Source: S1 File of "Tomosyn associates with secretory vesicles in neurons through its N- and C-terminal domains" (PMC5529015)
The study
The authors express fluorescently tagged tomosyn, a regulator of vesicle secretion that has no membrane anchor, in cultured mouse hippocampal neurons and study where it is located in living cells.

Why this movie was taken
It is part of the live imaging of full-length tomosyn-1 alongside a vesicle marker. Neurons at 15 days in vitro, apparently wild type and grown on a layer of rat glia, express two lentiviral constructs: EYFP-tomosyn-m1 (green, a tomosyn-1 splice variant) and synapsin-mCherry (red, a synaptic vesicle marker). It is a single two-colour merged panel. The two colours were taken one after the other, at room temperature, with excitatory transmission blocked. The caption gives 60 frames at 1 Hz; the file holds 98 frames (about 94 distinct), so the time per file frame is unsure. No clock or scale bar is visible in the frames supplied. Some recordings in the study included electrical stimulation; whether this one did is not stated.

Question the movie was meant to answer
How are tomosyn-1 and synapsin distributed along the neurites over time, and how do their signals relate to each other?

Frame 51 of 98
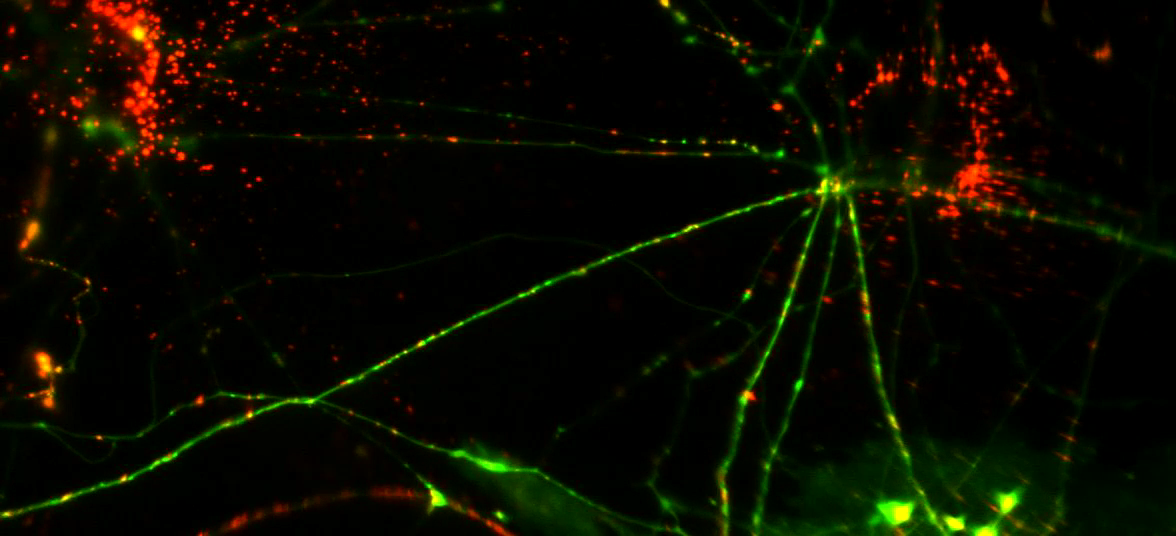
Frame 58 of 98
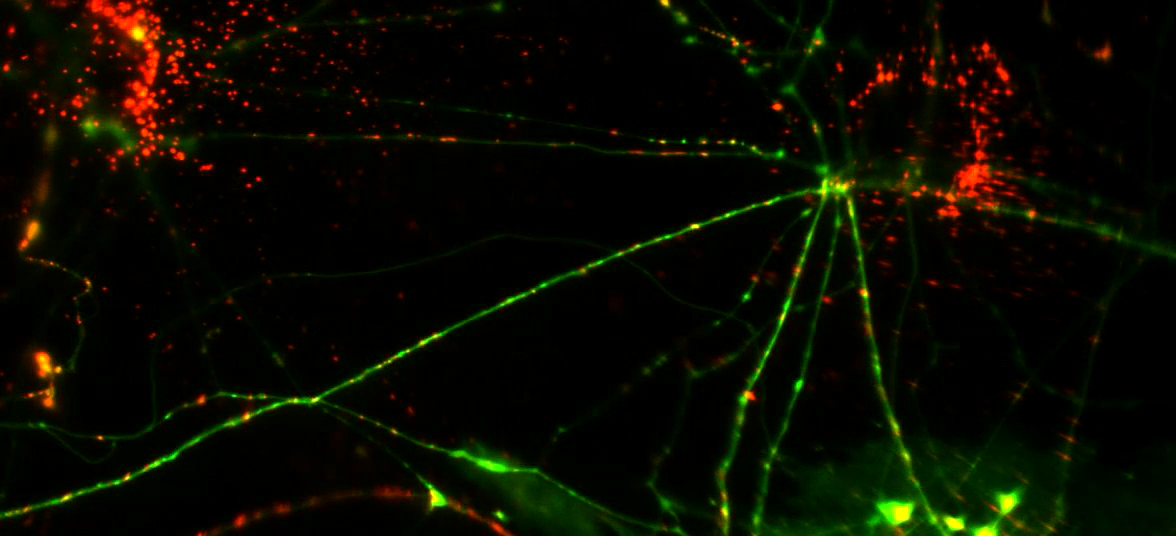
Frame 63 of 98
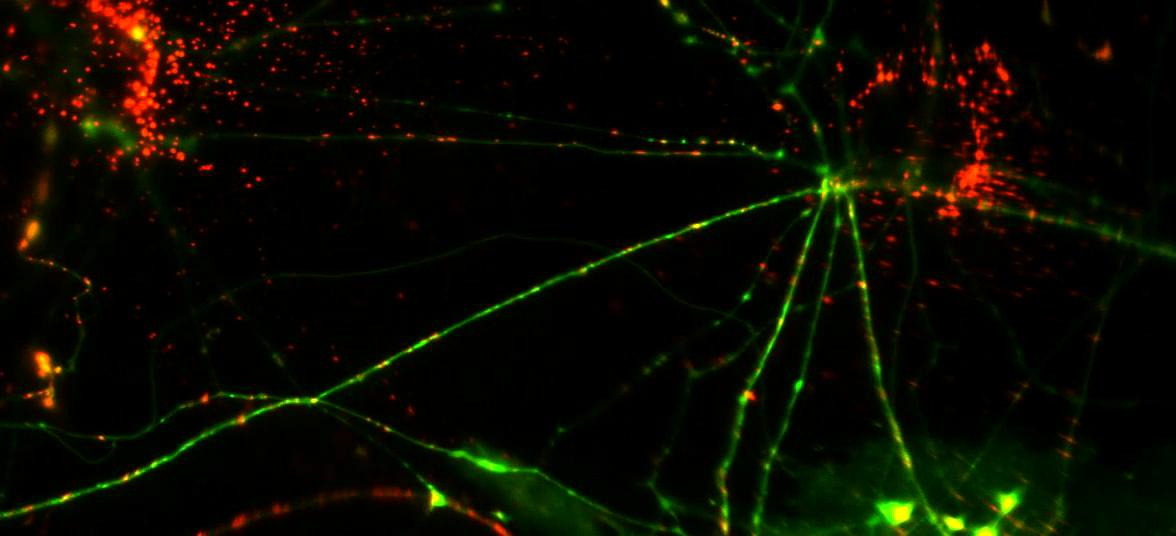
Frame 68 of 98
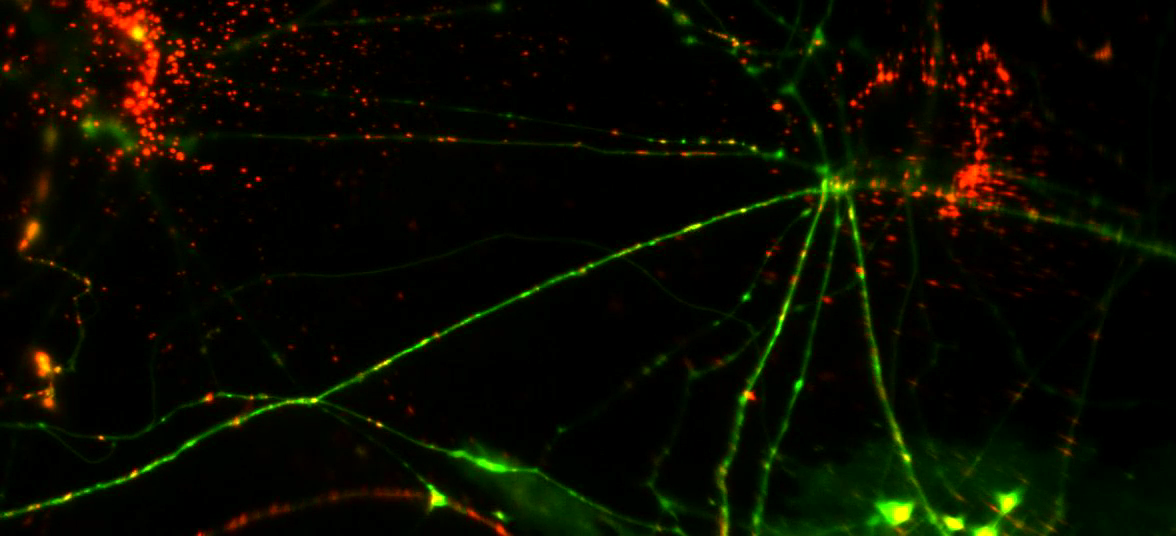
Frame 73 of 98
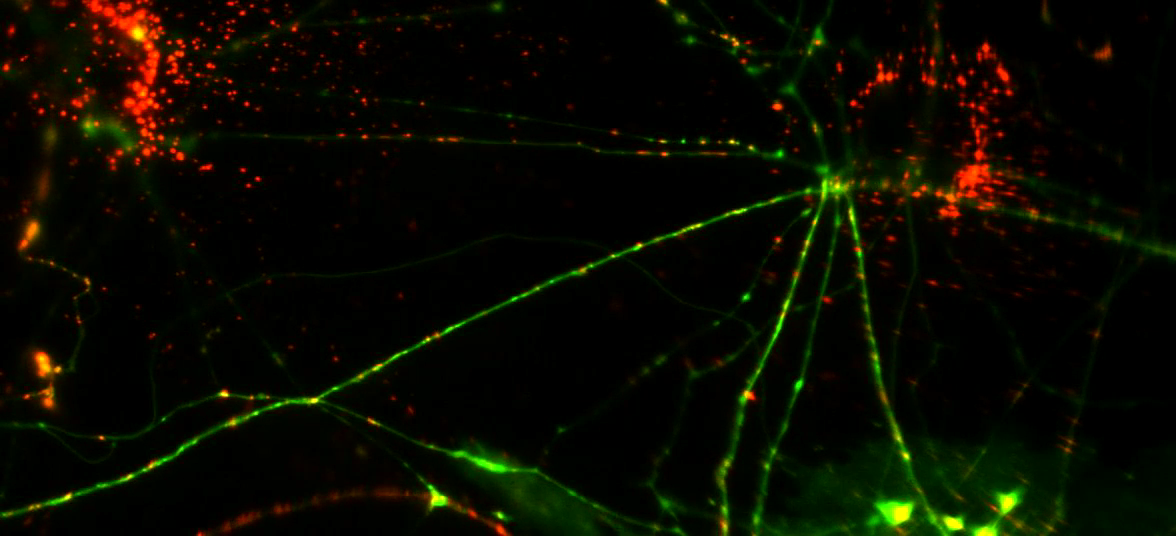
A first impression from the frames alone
A packet mobilises a resident cluster, slows while joined, then speeds up around the time it sheds part of it. Seen: a synapsin-rich packet reaches a double-labelled cluster at about frames 51-53. A compact yoked spot then creeps toward the junction (56-64) and the old site is depleted. From about 67 the synapsin-rich front moves faster, and by 73 a double-labelled part has been left and drifts the other way. From its positions on the contact sheets, progress per file frame while joined is very roughly half that before and after. Inference: the cluster acts as mechanical load or brings opposing motors, so pickup, tug-of-war and release may all occur in one encounter. The leader recovers speed and has less tomosyn than the joined spot, so tomosyn-rich material may be the part that lags.

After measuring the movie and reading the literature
Vesicle packet moves a cluster, stalls, sheds part
In one event, a fast-moving packet of synaptic vesicle material in a nerve fibre merges with a parked cluster, creeps and nearly stops for a few seconds, then races on as one combined spot and only afterwards drops part of it, so extra load alone does not readily explain the slowing.

Neurites carry small moving packets of synaptic vesicle material past parked clusters. The first reader proposed that one packet picked up a parked cluster, was slowed by it, and sped up on shedding part. The cause could not be tested: there is no motor or track label and only one full event here. I rebuilt the movie without duplicate frames (about 57 images, about 1 s each) and made a two-colour kymograph.

The event is real. The packet runs at 6.2 px/s, reaches the cluster at about frame 53, creeps at 2.7 px/s for frames 56-66 with a near-stop at 61-65, then runs at 7.25 px/s. The old site empties and the moving spot brightens, though by less than the cluster held, so capture was partial or some material dispersed. A daughter spot separates at about frame 70 and drifts the other way.

The proposed mechanism fares worse. If load were the brake, speed should return when material is shed. In this event (1 of 1) full speed returns about two seconds before two peaks can be resolved; until then one narrow peak fits, and at image 40 two clearly fit better. Earlier the same cluster was shifted about 14 px in two seconds as a red-poor tomosyn packet arrived, and that packet did not slow (5.5, 7.6, 7.4 px/s). In s004 a packet joins a cluster, separates with its original signal, yet creeps for six more seconds. A local tether, track end or motor switch fits better than weight; opposing motors that let go before separation remain possible.

Two corrections. The red-leading look is largely because the colours were taken in turn. And the lagging part is not tomosyn-rich: the daughter has the lower green-to-red ratio.

Slowing is not general. Of nine encounter segments measured elsewhere, two show it, six do not and one is ambiguous. One of five other tracks also slowed without a noted encounter (2 of 41 windows), so chance is not excluded. All were chosen by eye and give no rate.

The source paper notes puncta emerging from clusters and shows pausing and branching kymographs, but none of Figs 3-9 measures speed through an encounter. Merging and shedding of packets is published (PMC2908741), as is more pausing on encounter (PMC3103415); slowing at stationary organelles is the title of a paper cited in PMC6823667 that I could not open. This is a well-resolved example of known behaviour. Recovery before shedding is the only part I did not find in print.

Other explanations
1. Mechanical load (first reader): about 7%. For: slowing coincides with joining. Against: 7-8 px/s while still combined, no slowing in the earlier displacement of the same resident, slow after separation in s004. 
2. Tug-of-war with opposing motors: about 20%. For: near-stop with abrupt release, and the shed part moves in the opposite direction. Against: full speed came before separation. Opposing motors letting go early would still fit; untested without a motor marker. 
3. Chance spontaneous pause at that place: about 10%. For: slow windows (below half the track's median) without a noted encounter in 1 of 5 other tracks tested, 2 of 41 windows. Against: 0 such windows in the other 4 tracks (81 windows), and the only slow episode in this 44-image track falls at the only joining. 
4. Crossing without interaction: about 2%. Against: slope change and emptied site. 
5. Artefact (repeated frames, drift, display): about 1%. Survives de-duplication; drift at most 0.6 px.

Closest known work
Nearest opened: PMC2908741, hippocampal vesicle superpool, with 'both merging and shedding events' and packets acquiring vesicles to form new mobile units. Same phenomenon; the passages read give no speed through an encounter. 
PMC3103415 (opened): meeting the other vesicle type makes STVs and PTVs more likely to pause. Same encounter-linked pausing; 10 s interval, younger neurons, no carry-and-shed sequence in the passages read. 
PMC6823667 (opened): review stating that stationary cargo impedes moving cargo; it cites Che et al. 2016, 'Cargos slow down when crossing stationary organelles' (PMC4695265, tried, not available), which may already hold the kinetics. 
PMC7873188, PMC7578807 (abstracts only): pauses at microtubule ends; short actin-based bouts. 
Left as possibly new: speed recovery before shedding, and the lower tomosyn ratio of the shed part, each from 1 event.

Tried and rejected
Crossing without interaction: rejected by slope change and emptied site. Load as sufficient cause: not supported (recovery before split; no slowing in the earlier displacement; slow after separation in s004). Tomosyn-rich part lags: contradicted in this one event. Synapsin-rich leading edge: mostly the delay between colours. Slowing at every encounter: rejected; 6 of 9 segments measured elsewhere are crossings with speed roughly kept or raised, 1 (s004 branch) declines 8.6 to 6.7 to 5.4 px/s, 2 slow. Not possible: micrometre units, scaling of slowing with captured signal, encounter rate.

